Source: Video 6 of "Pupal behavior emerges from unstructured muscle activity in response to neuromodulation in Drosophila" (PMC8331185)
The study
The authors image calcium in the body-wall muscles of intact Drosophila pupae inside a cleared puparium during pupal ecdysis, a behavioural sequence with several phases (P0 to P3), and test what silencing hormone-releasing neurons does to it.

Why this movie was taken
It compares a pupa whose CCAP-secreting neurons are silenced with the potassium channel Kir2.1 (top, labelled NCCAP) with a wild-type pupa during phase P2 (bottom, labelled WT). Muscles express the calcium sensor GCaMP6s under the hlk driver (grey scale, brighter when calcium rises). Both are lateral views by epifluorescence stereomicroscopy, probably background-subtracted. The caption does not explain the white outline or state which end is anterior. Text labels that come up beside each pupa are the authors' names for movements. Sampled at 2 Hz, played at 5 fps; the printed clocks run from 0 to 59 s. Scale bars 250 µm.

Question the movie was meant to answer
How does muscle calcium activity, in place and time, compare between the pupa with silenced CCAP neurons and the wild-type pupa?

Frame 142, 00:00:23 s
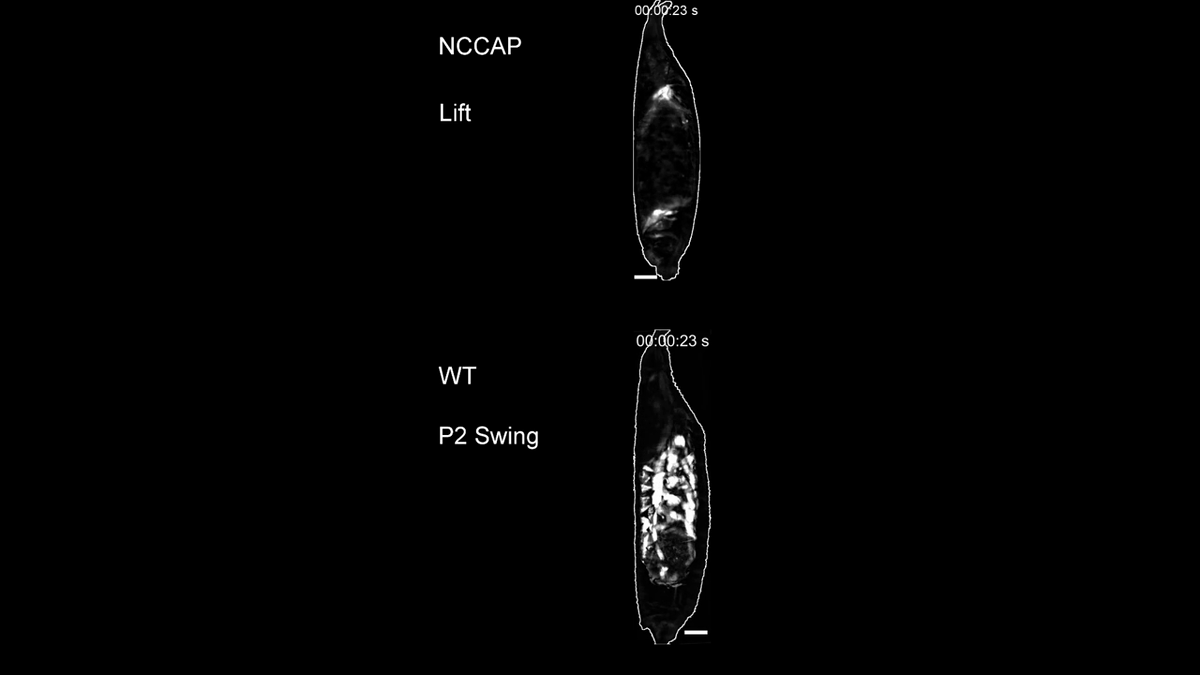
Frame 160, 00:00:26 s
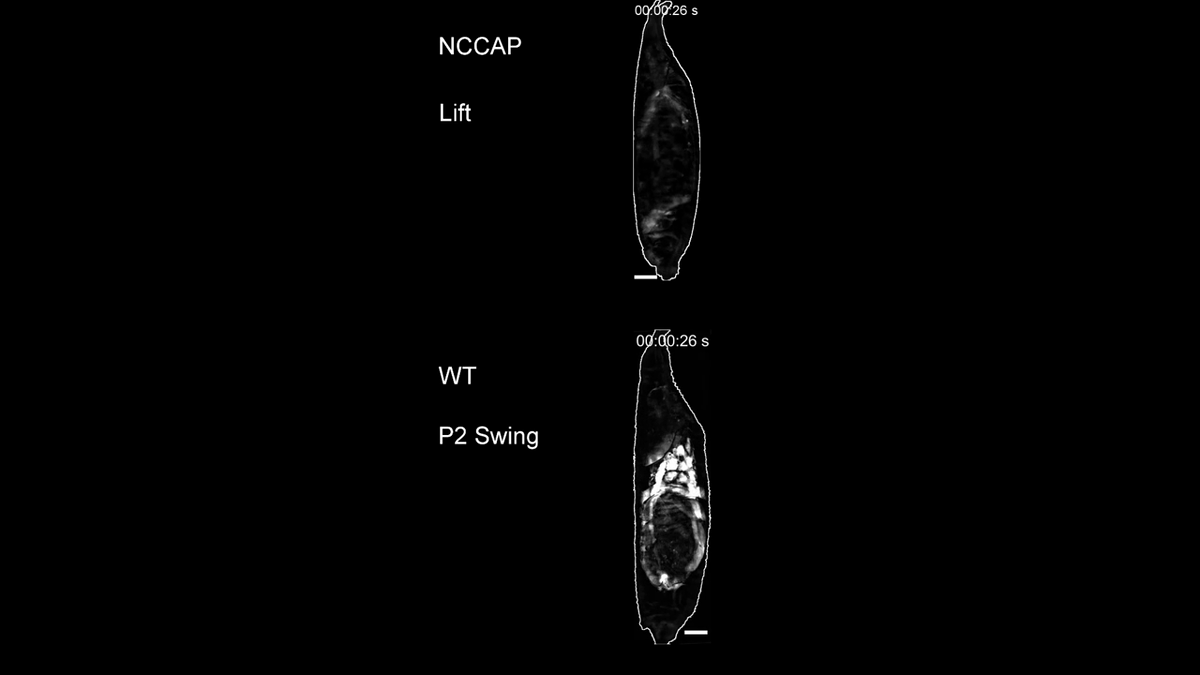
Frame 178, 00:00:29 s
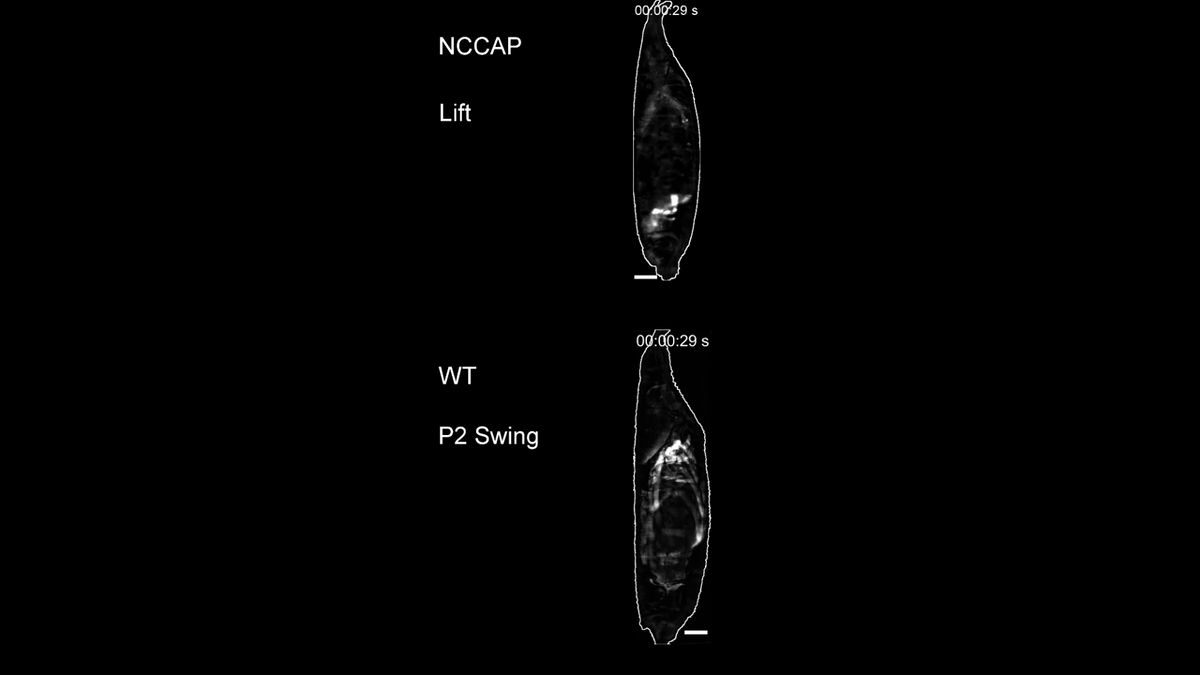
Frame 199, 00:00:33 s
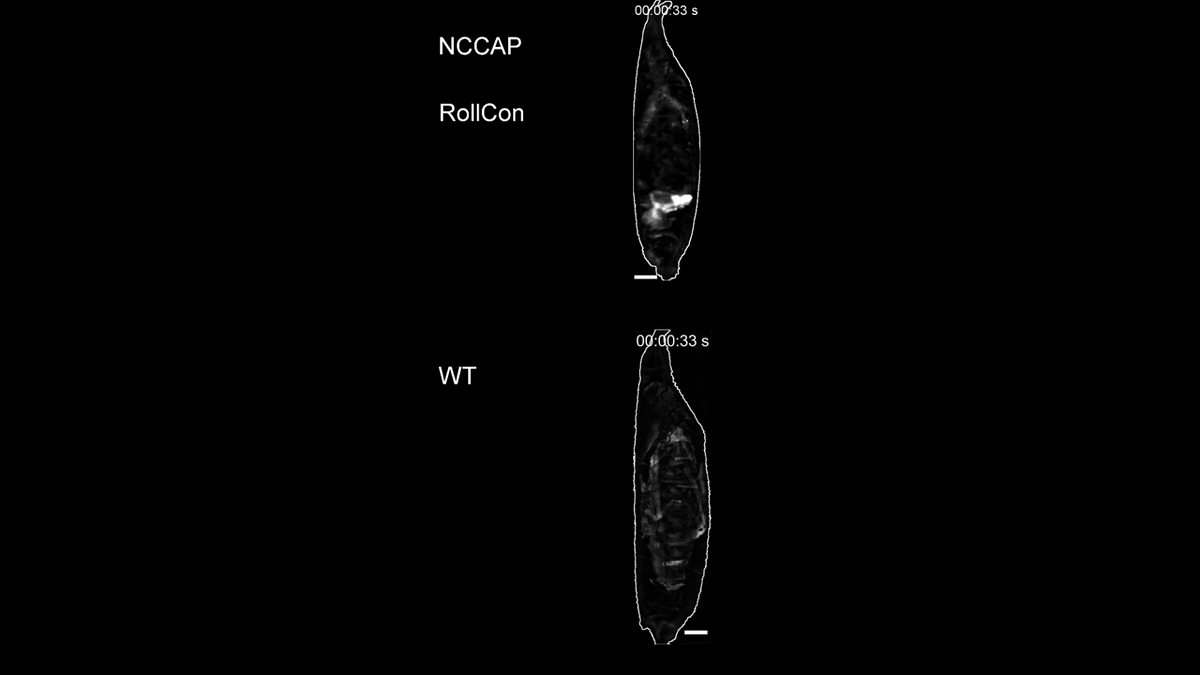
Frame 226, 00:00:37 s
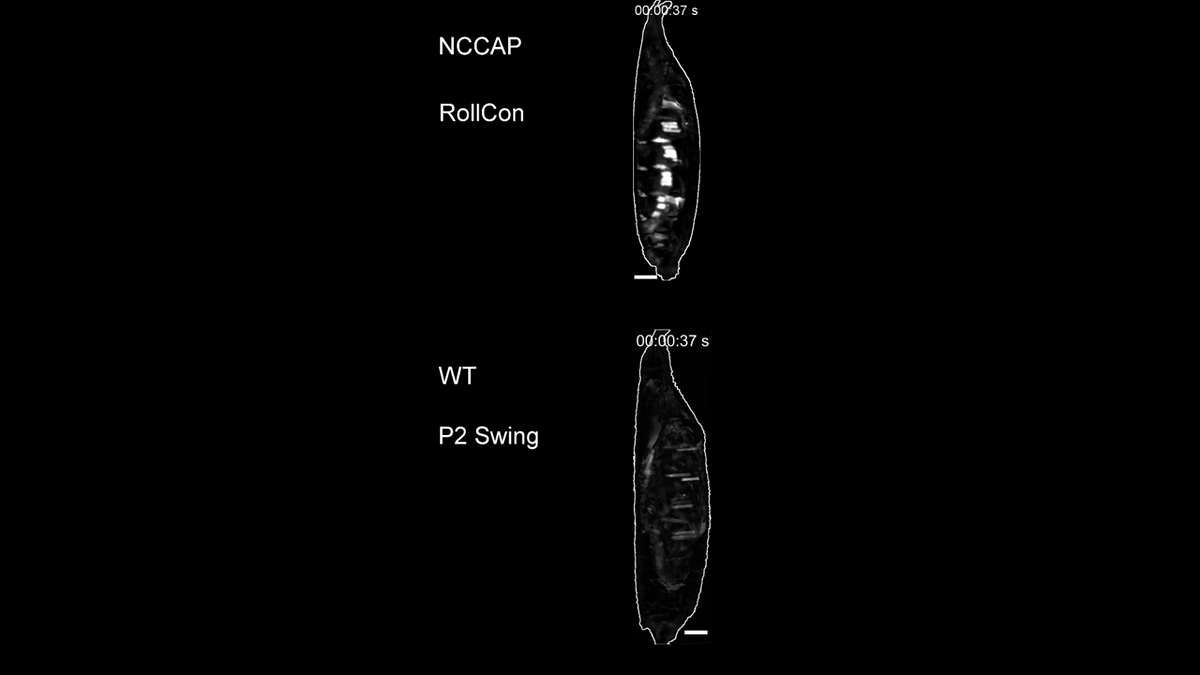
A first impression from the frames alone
Successive swings may ratchet the wild-type body away from the pointed end of the case. Frames: the front surface is pulled back in the second and third swings, rebounds only partly, and leaves the largest empty space during the third (47-52 s). The blunt tip does not move forward to meet it; at about 50-54 s it seems to sit closer to the blunt end of the case than before. Inference: shortening alone would bring the two ends together, so part of the movement may be net backward displacement, with the swollen relaxed segments acting as an anchor against the case while the block pulls the front toward them. The silenced pupa's front stays in place. This would make the swing a mechanical stroke that opens space at the probable head end.

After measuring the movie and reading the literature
Fly pupa shifts back in its case
In one normal fly pupa the body ended up about a tenth of a millimetre further back in its case over three swings (one clear step, one unfinished, one swing with none), a retreat already known in outline for flies, and the proposed anchoring by swollen segments is not supported.

Three limits come first. This is one wild-type animal; only three swings are seen; and the force, whether muscle, pressure or gas, cannot be tested in this movie.

The first reader suspected that swings move the body away from the pointed end of the case. The net shift is there. The case shows 0 px movement. The front edge goes back slightly in swing 1 and returns fully, so that swing leaves no step. In swing 2 it goes from 42 to 64 px and returns only to 54, a net retreat of about 150 µm. In swing 3 it reaches 74-77 and has rebounded to 64 when the clip ends (scale). That is one clear step in two completed swings, with a third provisional. The trunk moves back 7 px around swing 2, but only 1-3 px at matched times around swing 3. The tip hardly moves until swing 3, then goes back 9-10 px. The body therefore retreats and shortens, but not as a regular ratchet. Some of the "empty" area is dim anterior body.

The proposed anchor is not supported. In 3 of 3 swings the relaxed rear segments slide forward 12-14 px while the front is drawn back; in swings 2 and 3 the rear re-extends abruptly while the front is still compact. That this sequence produces the net step is my inference.

A second animal, in bright field, shows its tail moving about 325 µm rearward from late P1 into P2 as the rear air gap shrinks, but sampling is too coarse to see steps and its front gap was not confirmed by number. Video 5 cannot count as a repeat: its swing is the first swing of this same movie. P1 footage shows no net retreat. The silenced pupa's front stays within 2 px and its trunk drifts slightly forward, but as it mostly performs P1-type movements this says little about P2 or CCAP.

The retreat is known in outline. In blow flies, gas moving forward forces the pupa backward until there is space for the head (PMC5319339). The source paper's figures already draw much of it: the front receding in a swing, the anterior limit lower after five swings, P3 activity further back in the case. Its text nevertheless calls the pupa's position fixed, and I found no measurement of displacement per swing. What remains is a small timing measurement, which needs simultaneous bright field and calcium over a whole P2 in several pupae.

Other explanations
1. Shortening alone: opposed by +7 px trunk shift and +10 px tip shift; the front moving more than the tip shows that it contributes. 0.07.
2. Drift or registration error: opposed by 0 px case shift. 0.02.
3. Gas is the main force and muscles only move it: the blow-fly account; the shrinking rear gap in video 1 fits. Not separable here. 0.4 as main force.
4. Passing inflation of the tip: it stays at 274 about 5 s after dimming, then the clip ends. 0.12 for the tip part.
5. Roll or out-of-plane change: sideways patch shifts up to 4 px and untracked roll; cannot easily move both ends back. 0.08.
6. The front edge is shed lining or mouthparts rather than pupal surface: not excluded for that edge; trunk shift is independent of it. 0.2.

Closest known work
Nearest, opened in passages: PMC5319339, X-ray of blow fly Calliphora vicina. Gas moving anteriorly "forces the pupa posteriorly until a space is created at the anterior end of the puparium into which the head can be seen to evert"; contractions help move the gas. Same: backward retreat opening head space. Different: blow fly, 1-2 min frames, gas as the force, no muscle calcium. Left as new: size and timing of the retreat relative to individual swings in one Drosophila, and the forward slide of the relaxed rear segments. PMC8331185 (source, opened). PMC4581697 (opened in passages): bubble translocation, then swings and head eversion within 1-2 min; no displacement in passages read. Bainbridge and Bownes 1981, Chadfield and Sparrow 1984, Zdarek and Friedman 1986: cited therein, not opened, and may describe the retreat in Drosophila. PMC5412940 and PMC5158135: search result only.

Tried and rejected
Tests the claim needs: (a) fixed case, passed; (b) both ends and trunk tracked, passed for net shift, failed as a step per swing (swing 1 none; trunk +1 to +3 px in swing 3); (c) silenced control, run: front patches 0 to 2 px and drift at y 120-220 of -2 to -7 px, forward; (d) second animal, passed for net tail retreat only; (e) gas, pressure and contact, cannot be run; (f) many consecutive swings, cannot be run with three.
Rejected measurements: threshold tip and block trackers locked on the case; first front tracker was jumpy; some front-edge values at the three thresholds jump to other structures; tracks near y 220-235 lost at muscle onset; 17 to 59 s patch matches had low NCC; the same patch match used for the silenced front failed on the wild type (NCC 0.19-0.42), so that method's null is supported only by the frame-to-frame tracker, which does see wild-type movement; video 5 automatic extents failed; one script ran out of memory.

